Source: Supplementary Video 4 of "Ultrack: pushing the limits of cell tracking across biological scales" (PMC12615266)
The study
The authors present Ultrack, software that segments and tracks cells together by considering many candidate outlines per cell and choosing among them using consistency over time. They test it on several kinds of microscopy data.

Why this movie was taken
It is the label-free test. Cultured A549 cells, with no treatment mentioned, were imaged by quantitative phase imaging on a widefield transmission microscope. A neural network (VSCyto2D) predicted nuclear and membrane images from the phase data; these are computed, not real fluorescent dyes. Ultrack used these intensities directly, without segmentation labels. After a title card, the labelled layout has three panels: left, phase image (grey); middle, virtual staining, nuclei blue and membranes orange; right, Ultrack result as coloured overlays on the phase image (colours probably separate tracked cells, but this is not stated). Other layouts may follow. The analysed recording has 48 time points; frame interval and scale are not given.

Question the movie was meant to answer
Can individual cells be outlined and followed over time in label-free images by using virtually stained nuclei and membranes as the tracking input?

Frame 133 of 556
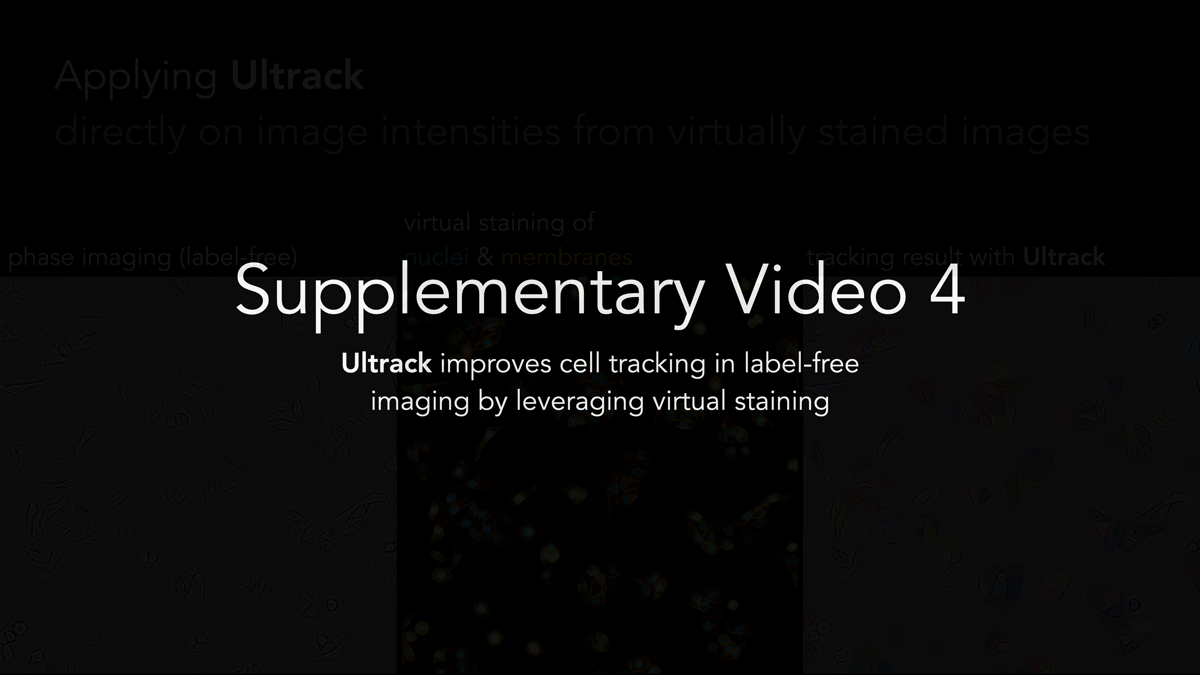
A549 cells, a human lung adenocarcinoma line with alveolar epithelial origins, are growing here as a sparse, subconfluent culture. Each cell grips the dish through integrin adhesions and spreads by pushing out actin-rich lamellipodia, while cadherin contacts can hold neighbours together in loose islands. From other work, these cells crawl, change shape and keep proliferating, rounding up for mitosis as they loosen their adhesions and stiffen their cortex, then respreading as two daughters. No dye reports any of this: phase contrast arises because protein-rich cytoplasm and nuclei delay light more than medium does, and the nuclear and membrane signals are computed from that. The experiment asks whether these predictions suffice to keep each cell's identity as it moves, touches neighbours or divides.

The culture is still dim behind the fading title card, but cells already show mixed states. Some sit in small islands of flattened, overlapping or abutting cells, others are isolated and spindle-shaped, probably polarized for migration, and wide cell-free gaps leave room to crawl. A few are compact and round, including a touching pair that could be new daughters; poorly attached or dying cells would look similar, and one frame cannot separate these.

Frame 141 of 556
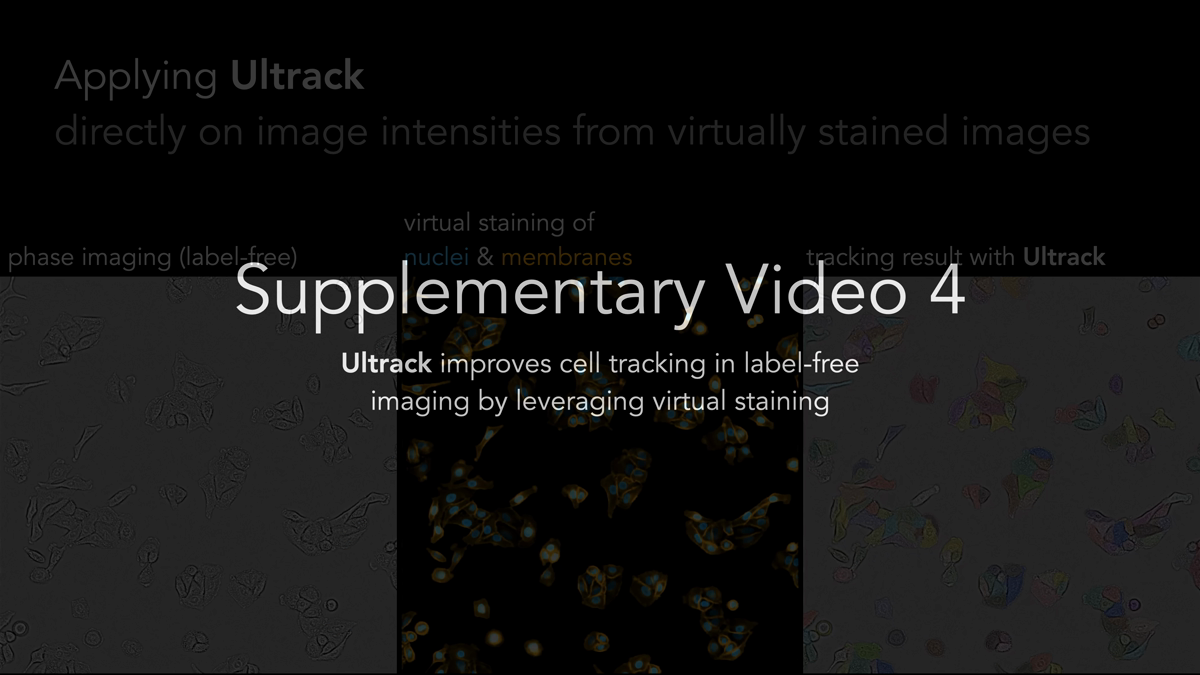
The A549 cells hold their positions and shapes over this interval, so no crawling, division or loss of contact can be read from it; the rising brightness is the title card fading, not a change in nuclear or membrane content.

The clearer view does refine how the islands are built. Predicted nuclei sit apart, with predicted membrane running between many of them, so these cells mostly abut side by side rather than pile up. In the compact islands, several wedge-shaped cells fit together within one smooth outline, as expected if adhesion and cortical tension draw neighbours together; they could be small clones whose daughters stayed attached, though cells that met by crawling would look the same. Another island trails elongated cells from its edge, probably more motile or less tightly held. The touching round pair is unchanged, so whether they are daughters remains open.

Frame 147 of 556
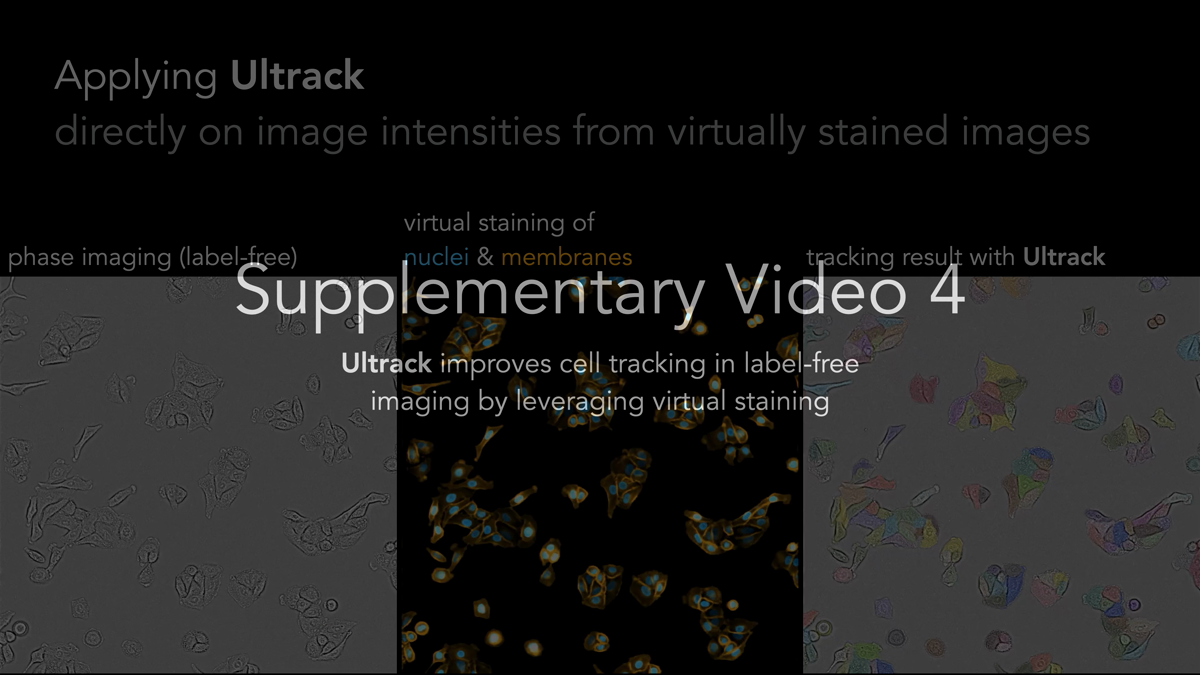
The A549 cells again keep their places, outlines and contacts. The recording is probably still held at one time point while the title fades, so this stillness says nothing about how motile or adherent they are.

The clearer view does show how spreading affects the label-free signal. Compact, round cells give a strong, pale predicted signal with little separation between nucleus and edge, whereas flattened island cells show a distinct nucleus inside a thin membrane outline. A rounded cell stacks its cytoplasm over a small footprint and so delays light more, which probably blurs the cues the network uses. Mitotic rounding, weak attachment and early death could all produce this, and only respreading, division or fragmentation would tell them apart.

Within the islands, Ultrack gives adjoining cells separate overlays that meet along their shared borders, which supports the side-by-side arrangement, though the overlays derive from the same predictions and are not independent proof.

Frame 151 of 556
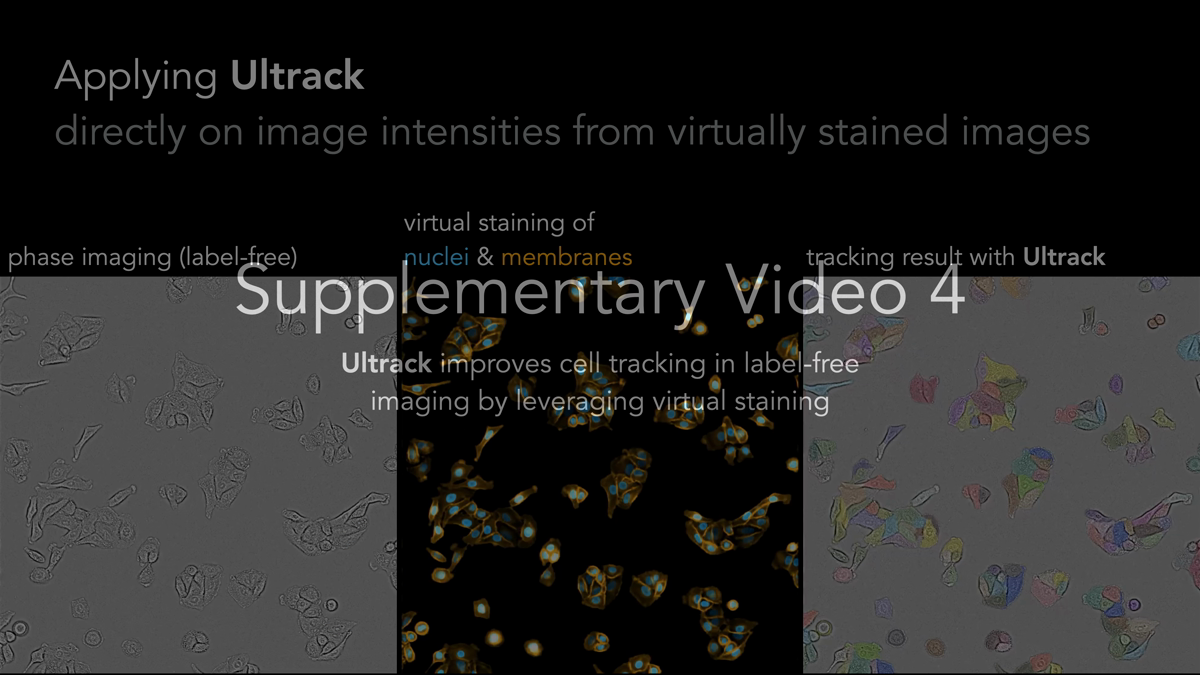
The A549 cells do not move, divide or change contacts over this interval: every island, spindle cell and round cell keeps its outline while the title fades. The recording is probably still paused on one time point, so this says nothing about motility.

The fading title does show more of the contact geometry. In the compact islands, several cells meet at shared inner corners, while their free edges join into a rounded outer border. That is the arrangement expected where cell–cell adhesion competes with cortical tension. The larger, ragged islands keep pointed corners facing open dish, probably where cells pull on their substrate adhesions or extend protrusions. Adhesion and traction may therefore be balanced differently from one island to the next, though only motion could show which edges are advancing.

The touching round pair keeps two separate, dark-rimmed outlines, so these are two bodies rather than one cell in mid-cleavage, but their origin and viability remain open.

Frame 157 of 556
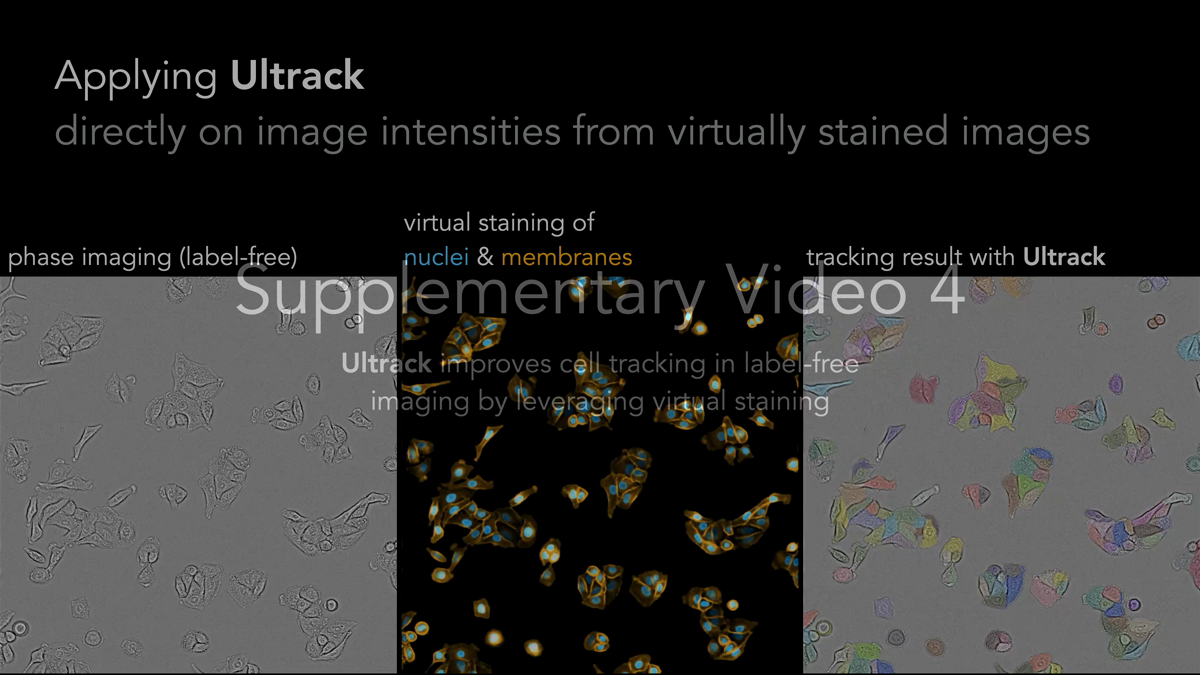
The A549 cells show no movement, division or change of contact here. Each island, spindle cell and round cell keeps its outline as the title fades, so the recording is probably still on one time point and cell behaviour cannot yet be judged.

The clearer view does show small groupings between the single cells and the large islands. Several compact bodies consist of two cells pressed together along a short, straight border; the one left of the central island has two predicted nuclei and a separate overlay on each half. Such doublets could be sisters that stayed attached after division or cells that met by crawling, and only their history would tell.

The isolated spindle cell above the large left island is clearly tinted only over its broad half, while its narrow half looks uncovered or only faintly covered. It holds one predicted nucleus, in the broad half, and its predicted membrane continues unbroken into the tail. It is therefore most likely one polarized cell whose thin process was left out of the main outline, rather than two cells joined end to end.

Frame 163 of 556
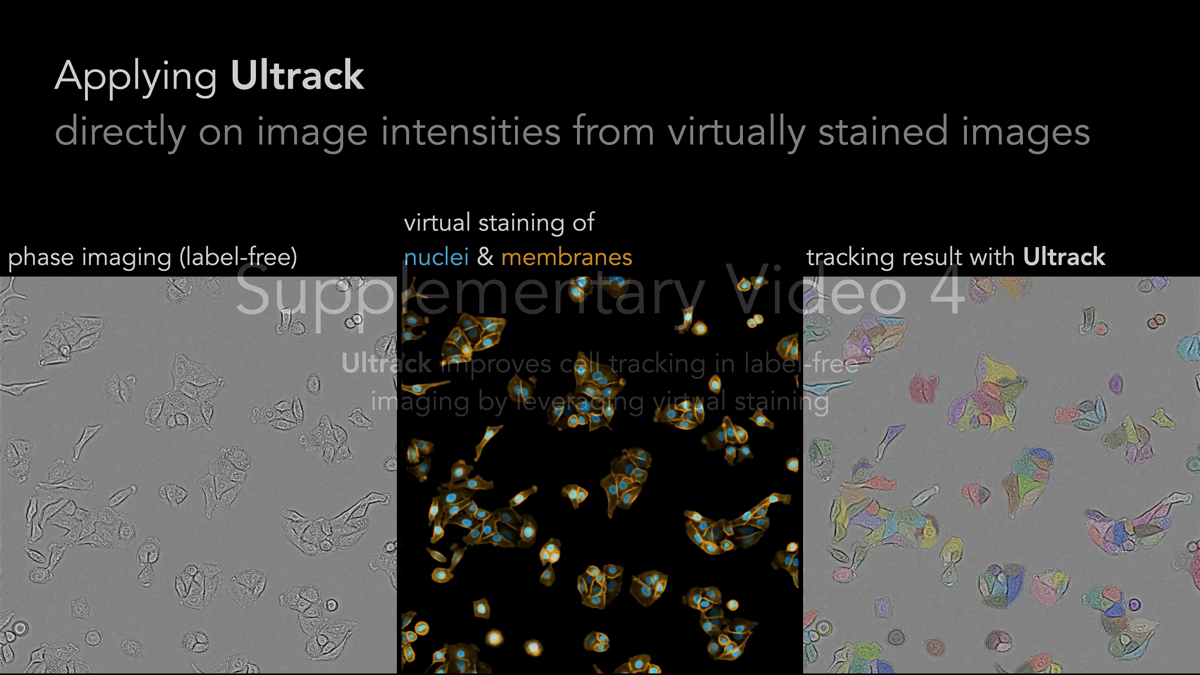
The A549 cells do not move, divide or change contacts here. Every outline and overlay stays in place while the title fades, so the recording is probably still paused and the stillness is not evidence of quiescence.

The static view does show that neighbours within one island spread to very different extents. In the large ragged island near the top centre, a broad cell extends a pointed free edge into open dish, while much smaller outlined cells sit among their neighbours along the opposite side. A cell with free edge can probably anchor new adhesions and flatten, whereas one hemmed in by contacts has less substrate to claim. Recent division could also leave smaller cells, since each daughter starts with about half the mother's volume, and some small overlays could be fragments of one cell split by the segmentation. Growth, respreading or merging of outlines over time would separate these explanations.

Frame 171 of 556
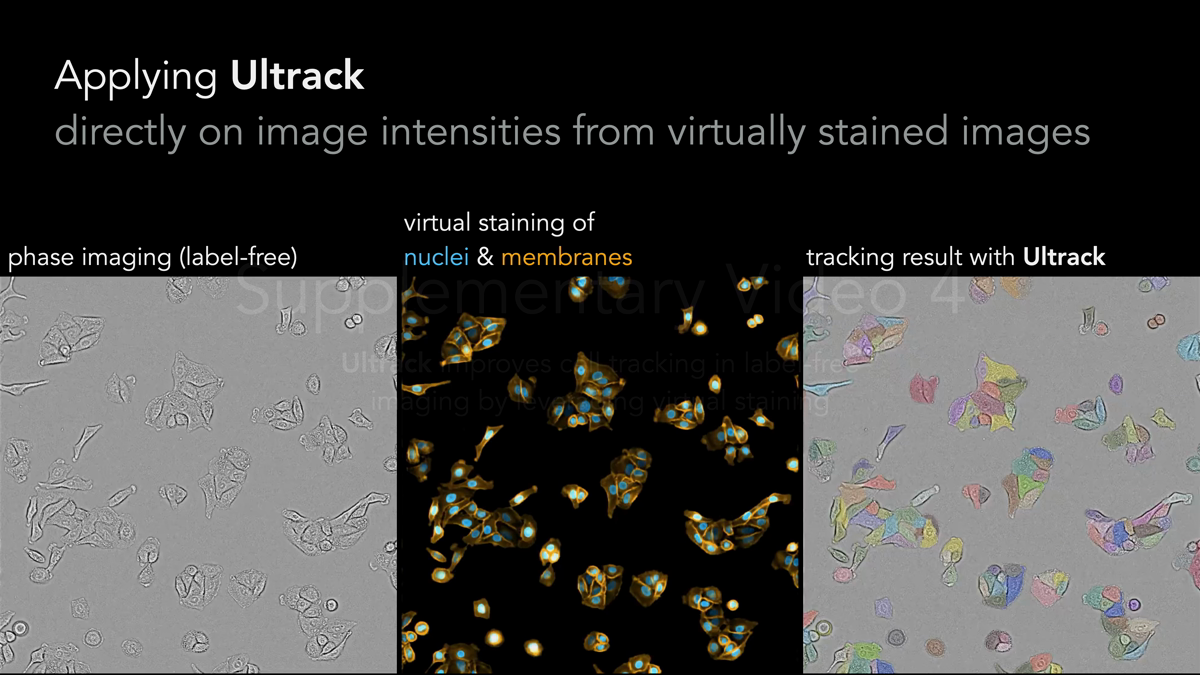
The A549 cells do not move, divide or change contacts here. Their outlines and overlays hold still while the last of the title fades, so the recording is probably still paused and the culture's motility remains unknown.

The static view does show one place where cell number and tracking disagree. Left of the large ragged island near the top centre, a compact body carries a single overlay, although a dark seam runs through its middle in the phase image. The predicted signals show two nuclei, one on each side of a line of predicted membrane that follows the seam. This is what two tightly pressed cells would give, probably sisters or cells that met by crawling, counted as one by the tracking. A binucleate cell left by failed cytokinesis is less likely, because it would have no membrane between its nuclei, but the predictions come from the same phase image and a deep fold between nuclei could mislead them. If the two parts later separate or move independently, the single outline was a merge.

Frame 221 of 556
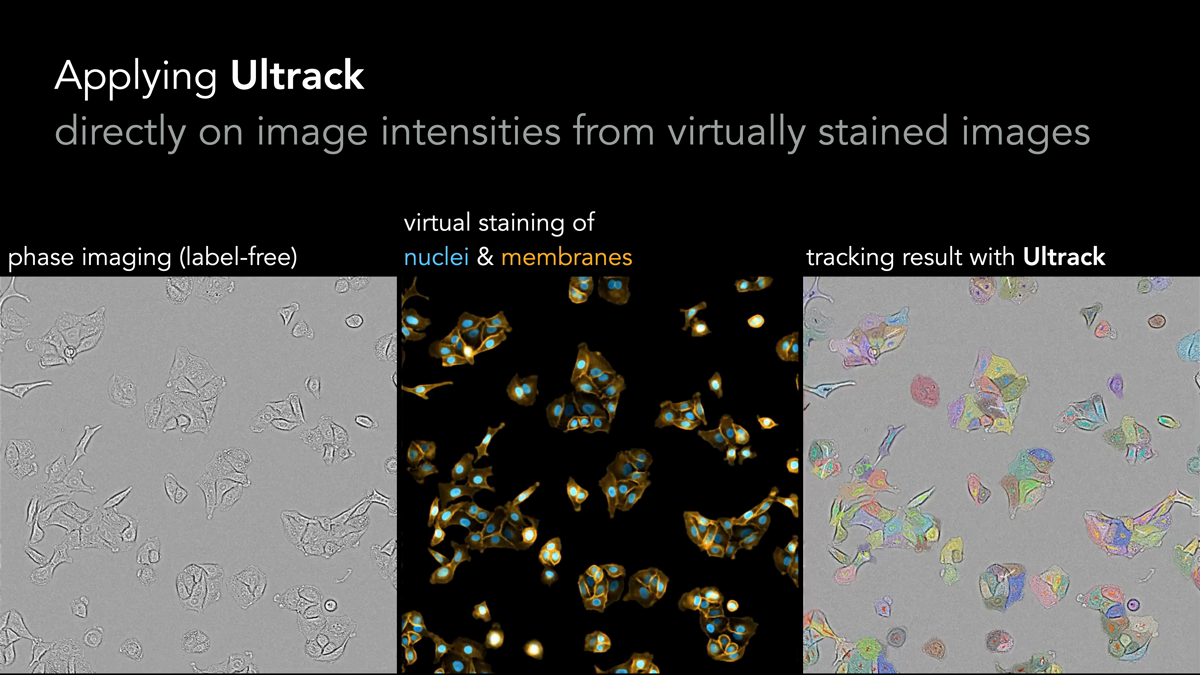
The A549 cells are now visibly active, confirming that the earlier stillness came from a paused recording; about six time points have played by now. Most islands remain intact while their edges and internal borders remodel, as expected when adhesion holds neighbours together while actin protrusions and cortical tension reshape each cell. The isolated spindle cell above the large left island shifts and narrows, drawing out thin, splayed ends around one predicted nucleus. This supports a single polarized cell and suggests traction at both ends.

In contrast, the cell at that island's right tip and one in the upper-left island become rounder and much brighter in the predicted signal. They probably thicken as they retract, perhaps entering mitosis, but no division follows yet and early death remains possible.

The touching round pair at upper right draws together into one smooth outline. Two predicted nuclei are still visible as the outlines join, and one overlay has covered both bodies from the start, so this is most likely compaction into a doublet by cell–cell adhesion and cortical tension, not loss of a cell. Neither partner spreads, so they may be daughters that have not re-adhered or poorly attached cells. The seamed body beside the top-centre island stays together.

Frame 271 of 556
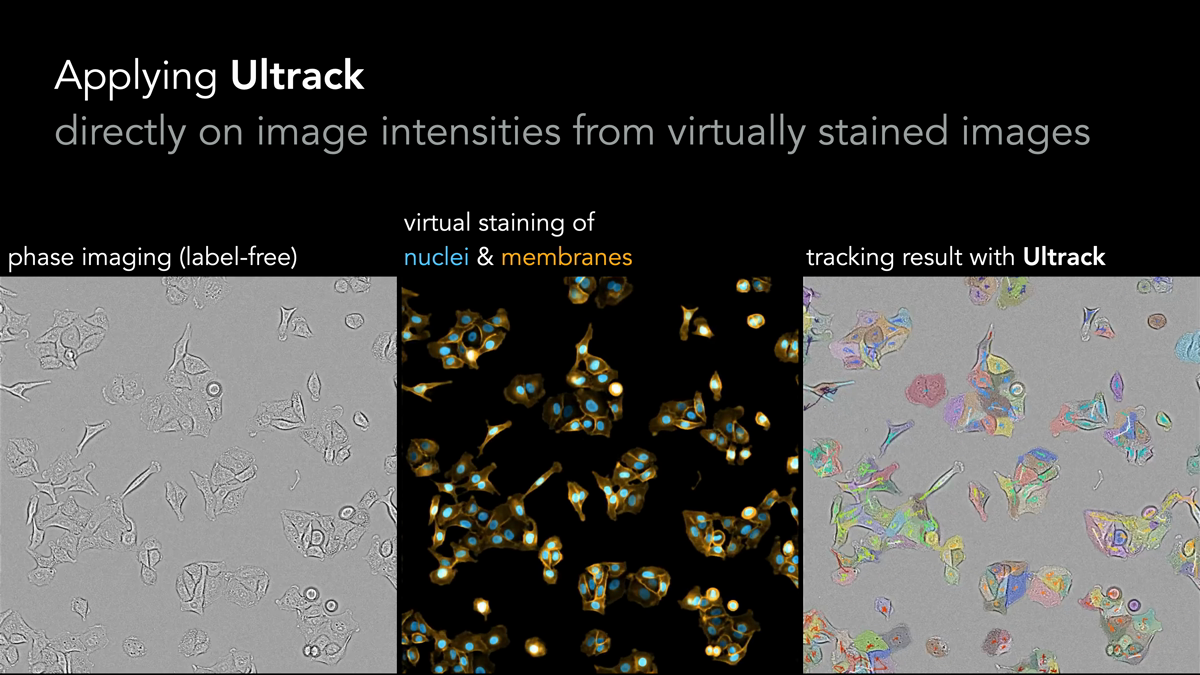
The A549 cells are now dividing as well as crawling. At the left edge of the central island, an elongated cell rounds into a bright sphere, and at the next time point two small bodies with separate predicted nuclei lie in its place and begin to flatten. That is the sequence expected when a cell loosens its adhesions, divides and respreads, although the furrow itself falls between time points. In the upper left part of the large left island, a flattened cell likewise becomes an oval with a bar across its middle, probably aligned chromosomes, and then two elongated cells with a nucleus each.

By the end, new round cells appear at the right edge of the top-centre island and within the right-hand island, and a tight round pair sits near the lower right. These may be entering or leaving mitosis, but their outcomes are not yet visible. In contrast, the rounded cells at the large left island's tip and in the upper-left island stay round throughout, which makes ordinary mitosis less likely and arrest, weak attachment or early death more plausible.

The top-centre island's leading cell draws out into a narrow point while staying joined to its neighbours, probably pulling against cell–cell adhesion. Below, two compact islands spread until their edges all but meet, showing that islands could also grow by contact.

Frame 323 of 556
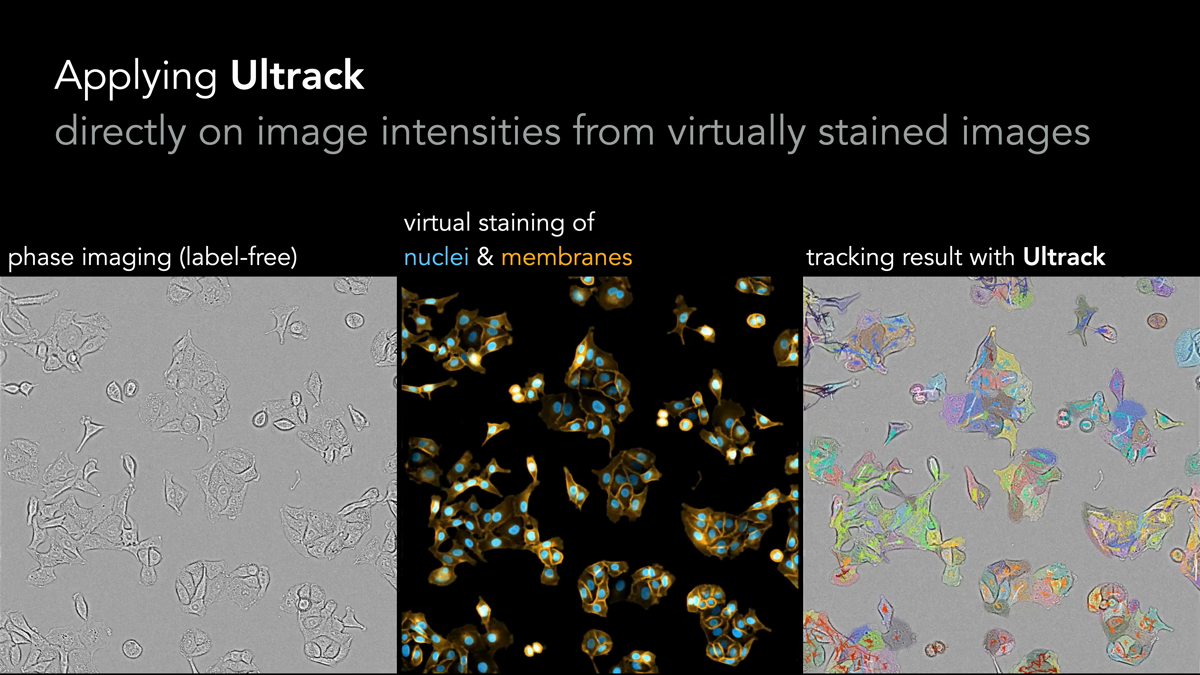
The A549 cells enter a burst of division, with predicted nuclei in the field rising from about 130 to 150. In the top-centre island alone, four cells divide within a few time points: the sphere at its right edge, the broad cell behind the leading cell, a cell on its left side, and the leading cell itself. The leading cell retracts its point, rounds into a sphere and becomes a pair, and one elongated daughter then re-extends the point. Front position is thus lost and regained through mitosis. In the right-hand island the enclosed round cell and several neighbours give way to small cells that spread where they are. Daughters regain adhesion near their birthplace, so islands grow from within.

The seamed body left of the top-centre island now separates, and both halves round together. The nearer half gives two flattening cells with their own predicted nuclei, the other a bright pair, so it was two cells sharing one overlay. Their closely timed mitoses would suit sisters.

The island at upper right loosens into rounded and elongated cells plus a bright pair, probably because several members enter mitosis and weaken their contacts. The upper-left island's persistently bright cell still does not visibly divide, which keeps arrest or poor health plausible.

